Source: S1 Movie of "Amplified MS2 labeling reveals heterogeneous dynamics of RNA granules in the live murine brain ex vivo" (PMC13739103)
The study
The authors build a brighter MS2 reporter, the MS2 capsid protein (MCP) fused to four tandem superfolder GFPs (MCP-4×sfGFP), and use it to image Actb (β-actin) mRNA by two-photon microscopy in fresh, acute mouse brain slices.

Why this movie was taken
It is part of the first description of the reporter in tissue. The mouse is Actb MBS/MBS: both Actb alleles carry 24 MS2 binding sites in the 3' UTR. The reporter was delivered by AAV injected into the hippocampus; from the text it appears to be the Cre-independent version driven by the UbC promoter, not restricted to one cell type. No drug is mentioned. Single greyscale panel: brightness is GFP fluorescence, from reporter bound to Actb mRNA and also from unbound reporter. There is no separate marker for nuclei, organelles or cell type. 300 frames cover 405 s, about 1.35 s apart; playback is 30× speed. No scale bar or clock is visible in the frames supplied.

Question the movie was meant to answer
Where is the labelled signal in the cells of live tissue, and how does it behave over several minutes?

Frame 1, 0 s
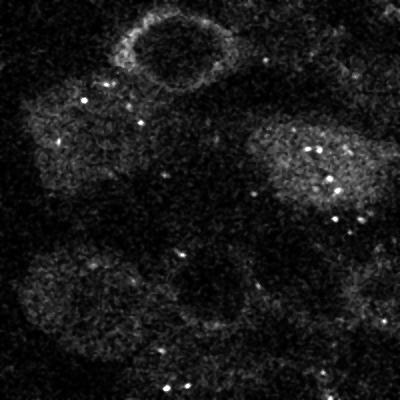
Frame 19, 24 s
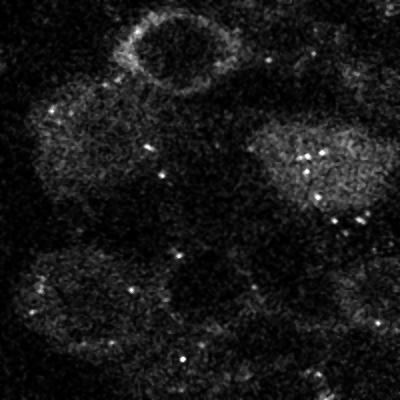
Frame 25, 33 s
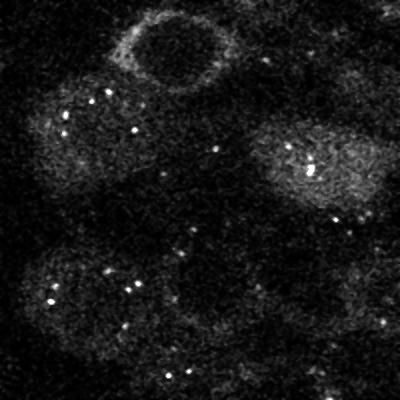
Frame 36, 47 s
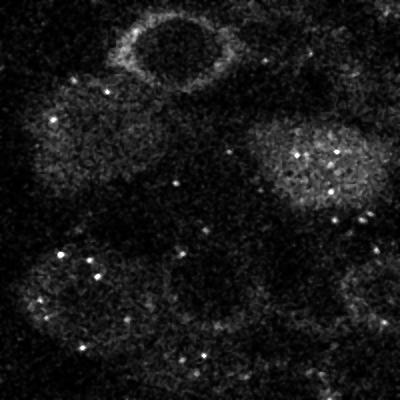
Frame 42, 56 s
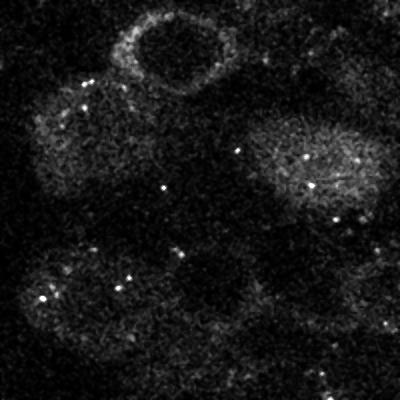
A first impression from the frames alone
The cell with the brightest cytoplasmic reporter shows no mobile Actb-like particles. Seen: the ring cell has the brightest diffuse rim and the darkest nucleus, yet only a few fixed spots lie in its cytoplasm, while dimmer neighbours show several reshuffling puncta in most frames. Puncta of similar brightness stand out against the brightest soma, so background alone is a weak explanation. Inference: it may hold little Actb mRNA, be another cell type, or hold its mRNA in a form that is too fast, too dim or shielded from MCP. Free reporter and particle number are therefore not coupled across cells. With RNA from the same knock-in alleles, this could be a real cell-to-cell difference in Actb content or state.

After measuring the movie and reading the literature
Some brain cells show no roaming RNA dots
In one movie of live mouse brain, five cells have roaming dots of labelled actin RNA, but three ring-shaped cells, one of them with the brightest rim, have practically none of normal brightness; what these three cells are, and what their glow is, was not tested.

What the ring-shaped cells are, and whether their glow is the reporter at all, cannot be tested here: no marker, second colour, z-stack or FISH is supplied. What can be tested is whether they truly lack roaming dots. They do.

In this hippocampal slice every Actb transcript carries MS2 loops, so a cell making the reporter should show actin RNA as dots. Of eight cells measured, five have 203 to 1066 mobile detections in 300 frames and three have 0, 1 and 0. One of the three is the ring cell with the brightest rim; its upper-left neighbour's rate predicts about 285. A band of equal width around the nucleus gives 4 detections in the ring cell against 506 and 595 in two neighbours. The rim does not hide normal dots: of 273 real dots pasted into the ring, 206 were recovered, with similar results in the other two rims. At half brightness only 46 of 276 were found and at 0.35 only 4 of 286, so dim particles stay open. The authors themselves say granules with one or two mRNAs are poorly detected.

I first thought a dark nucleus marked these cells. That holds for two: nuclear signal is 0.10-0.17 of cytoplasm against 0.59-0.72 in two granule-rich cells. The third rim (0.28-0.37) nearly overlaps the granule-bearing middle cell (0.36-0.39), so it is not a clean rule. The reader's point that diffuse signal and dot number are not coupled holds best among the five granule cells: four differ nearly threefold in diffuse signal yet have similar rates. For the rims it depends on the untested identity of the glow.

A different cell class is my leading inference, at about 40%. The promoter is not cell-specific, and the authors describe mostly stationary granules in Gfap+ cells. The single Gfap+ cell of S3 shows no moving dots, in a test that finds pasted spots of median brightness 80% of the time but faint ones only 17%. That cell has many fixed spots, unlike the ring, which weakens the match. Autofluorescence with lipofuscin-like spots is a serious rival at about 30%; fading and jitter did not separate them.

The paper reports mobile granules, a few anchored ones and cell-type differences, but its text does not mention granule-free cells in this movie. Its Fig 1d probably shows them; no figure could be opened. So the observation is confirmed for one field, the Actb interpretation is unproven, and what is new is a count and its control. A spectral check, the wild-type slice with the same vector, and markers with Actb FISH would decide.

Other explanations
1. Rim light not free reporter (about 30%): autofluorescence, or a sick or untransduced cell with lipofuscin-like spots. For: dark nuclei in ring and second rim, fixed spots, no excess noise. Against: the ring rim slightly exceeds the brightest reporter cell; WT slices lacked bright spots by the paper. Not separable: fading 0.86, 0.92 and 0.74 in the three rims vs 0.75-0.86 in four granule cells and 0.63 in the middle cell; spot jitter slightly above a rough simulation in rim and neuropil spots alike. WT diffuse signal could not be viewed.
2. Reporter spread over much RNA or retained in cytoplasm, giving dim particles (about 15%). For: detection collapses by 0.35 brightness. Against: the middle cell has least reporter yet its puncta have median amplitude 79, against about 100 in others; that 20% drop is itself weak support for dimming.
3. Same neuron class with little Actb or no multi-copy granules (about 12%). The overlapping nuclear ratio makes this harder to reject.
4. Optical plane or thin rim (about 3%): equal-width annuli in three other cells hold 157-595 events; no z-stack to close it.
5. Masking or display scaling of normal puncta (<1%): excluded in all 3 rims.

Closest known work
PMC13739103 (source, opened): nearest. Same: dynamics differ by cell type, stationary glial granules, perinuclear fixed spots. Left as new: the count that 3 of 8 cells in S1 practically lack normally bright mobile granules, with a paste-in control.
PMC10936773 (opened, passages): MS2 in C. elegans; reporter level varies between embryos and cells, and low levels help. Same: reporter level matters and varies. Differs: worm embryo; here high background did not hide normal puncta.
PMC9477413 (opened, passages): tagged Actb mRNA mouse; the returned passages give no per-cell granule counts in adult brain.
PMC9804286, PMC4764586 (search abstracts only, not opened): Actb-MS2 dynamics in cultured or live cells.
PMC12889679 (preprint): tried, not available.

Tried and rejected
Masking by the rim: rejected for normal brightness in all 3 rims. Thin-rim geometry: rejected with matched annuli. Two clean cell classes by nuclear ratio: my first draft leaned on this; dropped because the right-edge rim (0.28-0.37) nearly overlaps the middle cell (0.36-0.39). Noise as proof against dim particles: dropped. Fading and spot jitter as autofluorescence tests: not discriminating. S2 tile counts: bright tiles with few events exist but may be nuclei. Failed runs: missing module; paste-in for S3 stopped at an image edge and was rerun.

